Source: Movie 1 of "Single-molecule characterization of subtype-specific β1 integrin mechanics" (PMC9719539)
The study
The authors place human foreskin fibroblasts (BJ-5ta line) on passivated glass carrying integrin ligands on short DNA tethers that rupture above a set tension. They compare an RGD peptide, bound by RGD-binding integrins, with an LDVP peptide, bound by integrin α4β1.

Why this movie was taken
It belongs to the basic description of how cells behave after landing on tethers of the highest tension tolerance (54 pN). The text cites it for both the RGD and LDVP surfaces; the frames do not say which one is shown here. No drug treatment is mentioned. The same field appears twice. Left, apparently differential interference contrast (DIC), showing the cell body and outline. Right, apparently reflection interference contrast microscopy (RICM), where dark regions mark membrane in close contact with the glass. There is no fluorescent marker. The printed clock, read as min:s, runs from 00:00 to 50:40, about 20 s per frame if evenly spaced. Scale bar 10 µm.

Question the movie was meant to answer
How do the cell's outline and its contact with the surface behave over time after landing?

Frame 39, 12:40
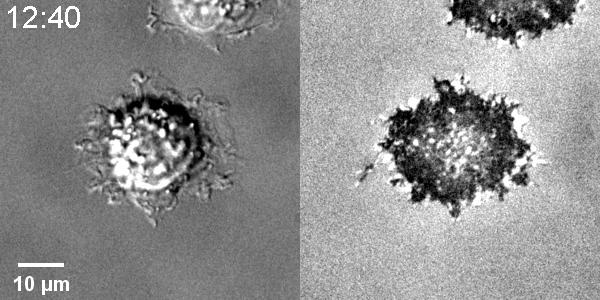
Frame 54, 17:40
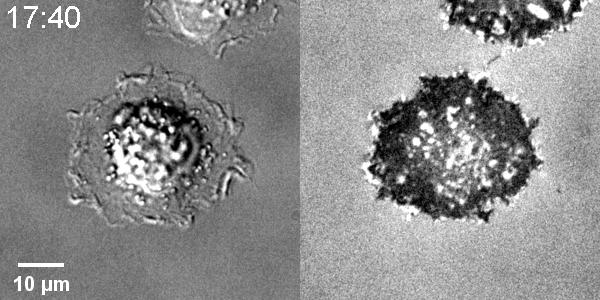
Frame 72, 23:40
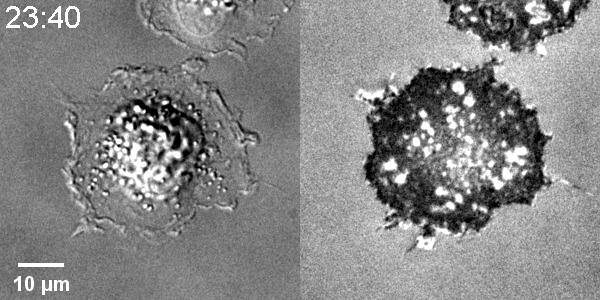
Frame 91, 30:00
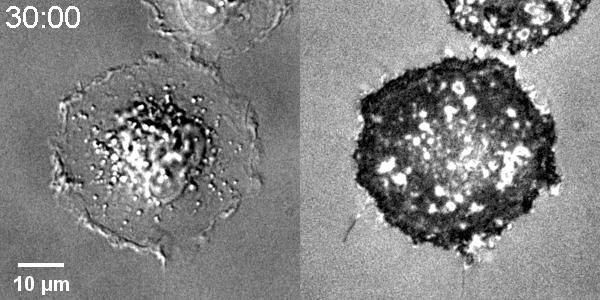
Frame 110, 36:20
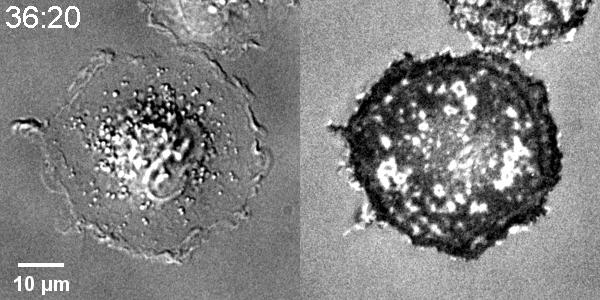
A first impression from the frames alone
Pockets open inside contact that was already dark, not only where an advancing edge sealed over a gap. The neighbour-side location is dark at 18:40 (frame 57), holds a compact bright pocket by 20:00 (frame 61), and can be followed in place, enlarging and showing a dark centre by about 24:20 to 26:00. On the lower flank, a place that looks dark at 21:40 carries a large pocket by 23:00. No notch or lifted flap visibly closes over either site in the sampled frames. This weakens the notes' favoured idea of fluid sealed in by surrounding adhesion, and suggests that membrane which had adhered closely is locally let go. Candidates, all inference, are fluid driven under the membrane by pressure (a hydraulic blister), exocytosis of a fluid vesicle at the ventral membrane, or local loss of integrin bonds by tether rupture or unbinding.

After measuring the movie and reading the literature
Gaps open under cell membrane already stuck down
In one spreading fibroblast, 75 of 77 lasting bright spots seen away from the cell centre (apparently small gaps under the cell) appeared at least two minutes after the cell's edge had passed, and 49 of the 77 appeared where contact with the glass had clearly been dark and close.

Tests that would settle the cause come first because they could not be run: there is no calibrated height, fluid dye, integrin or actin label, or osmotic change in these files. What follows is what is seen, in one cell and one companion movie.

As a fibroblast spreads, RICM turns dark where its underside lies close to glass, and bright spots then appear within the dark sheet. Were these gaps roofed over by the advancing edge, or places where contact was first made and then lost?

Every-frame tracing favours the second for most. At the neighbour-side site the edge passed near frame 41, pale patches closed by frame 47, and the site stayed dark (57 +/- 10 grey levels) until a spot appeared at frames 57-58, 2.3 um inside the edge, and widened in place. The early pale patch leaves room for re-opening at a weak spot. The lower-flank site flickered grey for minutes before turning bright at 68-69, so the first reader's 'dark' is only partly right there.

Of 77 persistent pockets away from the cell centre, 75 began at least 2 min after the edge passed, median lag 8 min and distance 4 um; 2 trace back unbroken to the edge. By one measure 49 were clearly dark first and 26 grey; by a stricter one 37 qualify. The census misses enclosed gaps that had closed before frame 61. In Movie 4, 10 of 10 seeded sites in newly gained contact were dark before brightening.

The inference is that membrane lifts locally and a shallow fluid gap grows. A greying centre fits a rising dome at site A but is absent at B. Organelle reflection is unlikely at A, because granules leave while the pocket stays.

The driving force is untested. Granules arrive at A as it opens, but over 62 births the link is not upheld. Rupture does not precede brightness in Movie 5, and LDVP-54pN tethers rupture little. Pressure, active pulling and unbinding cannot be separated.

The paper pictures bright patches under LDVP and VCAM cells (Fig. 1b); the passages read do not discuss them. Figs 2-4 and 6-9 were not opened. The nearest opened work describes vacuole-like dilations, fluid caps formed after osmotic or stretch changes. What is left as new is their slow, persistent appearance in ordinary spreading, if they are the same structure. I confirm the observation, leave the cause open, and rate it a new case of a known kind.

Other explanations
1) Gaps sealed in by the margin and kept open: 2 of 77 outer pockets. As the direct route, about 5%. An enclosed weak spot or sub-resolution gap that later re-opens is not excluded, about 25%, given the 26 grey-first sites and the pale patch at site A.
2) Exocytosis of a fluid vesicle: granules arrive at site A at frames 57-61 and B about 69-70, and the texture measure does register site A (24-46 before, 71 at frame 57). Over 62 births against matched controls: lag 0 p=0.04, uncorrected among 15 lags, site higher in only 52%; 28 dark-first births p=0.15. Not upheld, about 10%.
3) Tether rupture: Movie 5 LDVP-33pN rupture pixels are about 10 levels brighter in RICM but equally so 2 frames before as after; RGD-54pN rupture pixels are the same or darker. These are spatial averages, not traced openings, on a different tether. LDVP-54pN shows low rupture signal (Fig. 5h). Not supported, about 10%.
4) Organelle reflection or cytoplasm-thickness interference or focus: against it, pockets are local and fixed and outlast granules at site A. Not excluded without dual-wavelength RICM, about 15%.

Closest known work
Nearest, opened by passages: PMC4490354 (Kosmalska et al. 2015). Same: shallow caps of fluid between ventral membrane and substrate (vacuole-like dilations), with membrane detachment; lower adhesion enlarges them. Differs: triggered by osmotic or stretch changes, almost instant, resorbed in minutes, seen by fluorescence. Left as new: slow, persistent bright pockets in RICM appearing behind the margin in ordinary spreading, in one cell plus Movie 4; whether they are the same structure is untested.
PMC9944300 (opened by passages): model of inverse blebs/giant vacuoles under imposed pressure.
PMC10787898 (abstract only): interference reflection of basal membrane fluctuations in de-adhering HeLa cells.
PMC3728925 (abstract only): AFM mechanics of spreading cells.

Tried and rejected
Granule/exocytosis link: visible at site A, not upheld over 62 births. Rupture preceding opening in Movie 5: brightness difference without lead or lag. Drift: negligible. Filled-threshold area of single pockets failed (whole cell filled until frame 103); radial profiles used. The lower-flank crop was first centred off the pocket and redone. Greying centre as a general sign: seen at site A, absent at B.

